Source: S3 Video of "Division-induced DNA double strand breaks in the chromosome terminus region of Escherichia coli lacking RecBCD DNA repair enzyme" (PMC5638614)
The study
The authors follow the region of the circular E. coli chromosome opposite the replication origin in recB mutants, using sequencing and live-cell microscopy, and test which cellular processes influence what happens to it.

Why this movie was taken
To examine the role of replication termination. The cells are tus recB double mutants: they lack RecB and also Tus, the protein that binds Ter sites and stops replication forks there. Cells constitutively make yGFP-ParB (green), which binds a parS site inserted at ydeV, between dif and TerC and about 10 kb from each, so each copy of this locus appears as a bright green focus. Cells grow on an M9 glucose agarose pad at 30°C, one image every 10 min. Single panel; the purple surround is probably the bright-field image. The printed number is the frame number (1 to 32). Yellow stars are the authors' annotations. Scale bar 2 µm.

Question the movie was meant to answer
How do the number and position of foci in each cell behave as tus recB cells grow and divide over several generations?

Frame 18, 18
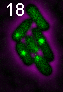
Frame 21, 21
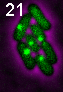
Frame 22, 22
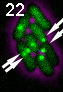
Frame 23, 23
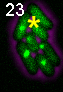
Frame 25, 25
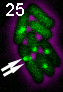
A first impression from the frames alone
A terminus focus appears in one daughter after the two cytoplasms already look separated. Frames: at 21 the diffuse yGFP-ParB already differs strongly across the pinch, with one bright focus on the upper side and only a faint patch below. At 22 the lower daughter has a full focus by its side wall while the upper one still has a smaller focus, which is gone at 23. Knowledge: FtsK pumps DNA at closing septa, and its relative SpoIIIE moves DNA through a closed one. Inference: if the unequal cytoplasm means the compartments were sealed, one parS copy may have crossed a nearly or fully closed septum, and the copy left behind was then lost. The alternative is that the lower copy was already present at 21 but out of focus or stripped of ParB.

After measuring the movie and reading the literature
Late terminus split at an almost closed septum
In one dividing bacterium the two halves already differ in background fluorescence while the second copy of the last-separating chromosome region is only a faint patch beside the pinch, becoming a bright spot 10 minutes later; this fits known very late DNA segregation, and crossing of a sealed wall was not tested.

Whether the septum was sealed was not tested and cannot be here; that would need a membrane dye and photobleaching. Nor was FtsK dependence tested.

The chromosome terminus is the last part of the E. coli chromosome to leave midcell. The first reader proposed that a terminus copy crossed a closed septum in one tus recB cell.

The sequence is mostly real, in one event. One bright focus lies at the upper side of the pinch at frame 21, two equal foci at frame 22 (2682, 2658), and only the lower one at 23. The upper-to-lower diffuse ratio goes 1.26, 1.96, 2.75 at frames 20-22, so the halves differ before the full lower focus is seen.

The premise of an empty lower half is weaker. At frame 21 a patch beside the pinch reaches 1.81-1.90 times the cytoplasm, against a maximum of 1.60 in 108 separate positions of one focus-free cell. It holds about 39% of the later focus signal. Against my reading, it sits at the boundary: moving the lane 2-3 px into the lower half drops it to 1.42-1.57, within noise. It was absent at frame 20. The copy could have been in passage rather than through.

Late appearance recurs. In this movie it is seen in 2 of 8 divisions identified by eye; the second has a borderline patch. Among five other movies it was found in one: in the dif movie, RecB+, halves already differing about 2.2-fold hold a weak septal patch (2465) that is a full focus (4447) one frame later. The other four were scored by eye only. In all three cases a weaker patch came first, and in two of three no focus was lost. So late appearance is not specific to breakage or to recB.

Two measurements do not help the sealing claim. The upper half brightened 1.75-fold in one frame while a bystander did not, so focus change or ParB release may contribute. A lower-half protein budget rose as much before the focus as with it, within wide mask limits.

Known biology covers the case. In slow growth ydeV sisters separate around or after constriction begins, and E. coli FtsK moves DNA through a channel already closed to protein. The authors mark this event and attribute the loss to septum-induced breakage; a follow-up in matP recB says the lost copy is one of two held at the septum.

Verdict: a real late split of one locus. Crossing of a sealed septum is undecided and would be a known kind of event.

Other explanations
1. A copy crossed a septum already closed to free ParB, after frame 21: about 15%. For: diffuse ratio 1.96 (main) and about 2.2 (S4) before the full focus; patch not resolved clear of the pinch. Against: a patch is already present; no sealing test. If true it resembles PMC5345879.
2. The copy had long been in the lower half, out of focus: about 10%. For: one plane likely; foci pairs flicker in S1 9/10/11 and 26/27. Against: no patch at frame 20; the single focus there is brighter and clipped.
3. The diffuse step is focus or tilt, not separation: not separable. For: upper half 60 to 106 in one frame while the bystander goes 105 to 101. Against: it persists to frame 24.
4. Protein budget: lower half over bystander 67 (52-84), 91 (73-110), 108 (96-122), 125 (110-137) at frames 20-23. It does not show a focus worth of ParB arriving at 22; inconclusive.
5. Noise: excluded for the frame-22 focus; unlikely for the frame-21 patch.

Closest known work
Nearest: PMC5345879 (opened in passages). E. coli FtsK pumps DNA through a septal channel that already stops HupA-mCherry diffusion; in 3 of 26 cells translocation began only after ZipA left. Same: DNA movement after protein exchange stops. Differs: asymmetric divisions of a min slmA zapB mutant, bulk DNA, no recB.
PMC5391129 (passages): same locus, M9; sisters separate around or after the onset of constriction; no sealing measure.
PMC3140498 (passages): dif region segregates in dividing cells; snapshots.
PMC5862497 (passages): follow-up; in matP recB the lost copy was always one of two foci left at the septum.
PMC4423119, PMC3646729 (abstracts only): SpoIIIE across the sporulation septum.
Left as new: only an untested possibility, that the terminus copy passes late in a recB cell about to lose one.

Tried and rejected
ParB budget: depends on mask edges. First null contaminated by overlays or misplaced lanes (values to 3.35), replaced. The earlier comparison of 1.94 with the null mixed lane widths; corrected to 1.81-1.90. Focus brightness as copy number: foci clip. FtsK dependence: not tested; in S5 frame 5 (one ftsK-deltaCter recB cell, by eye) foci lie on both sides of the constriction, which says nothing about closed septa.

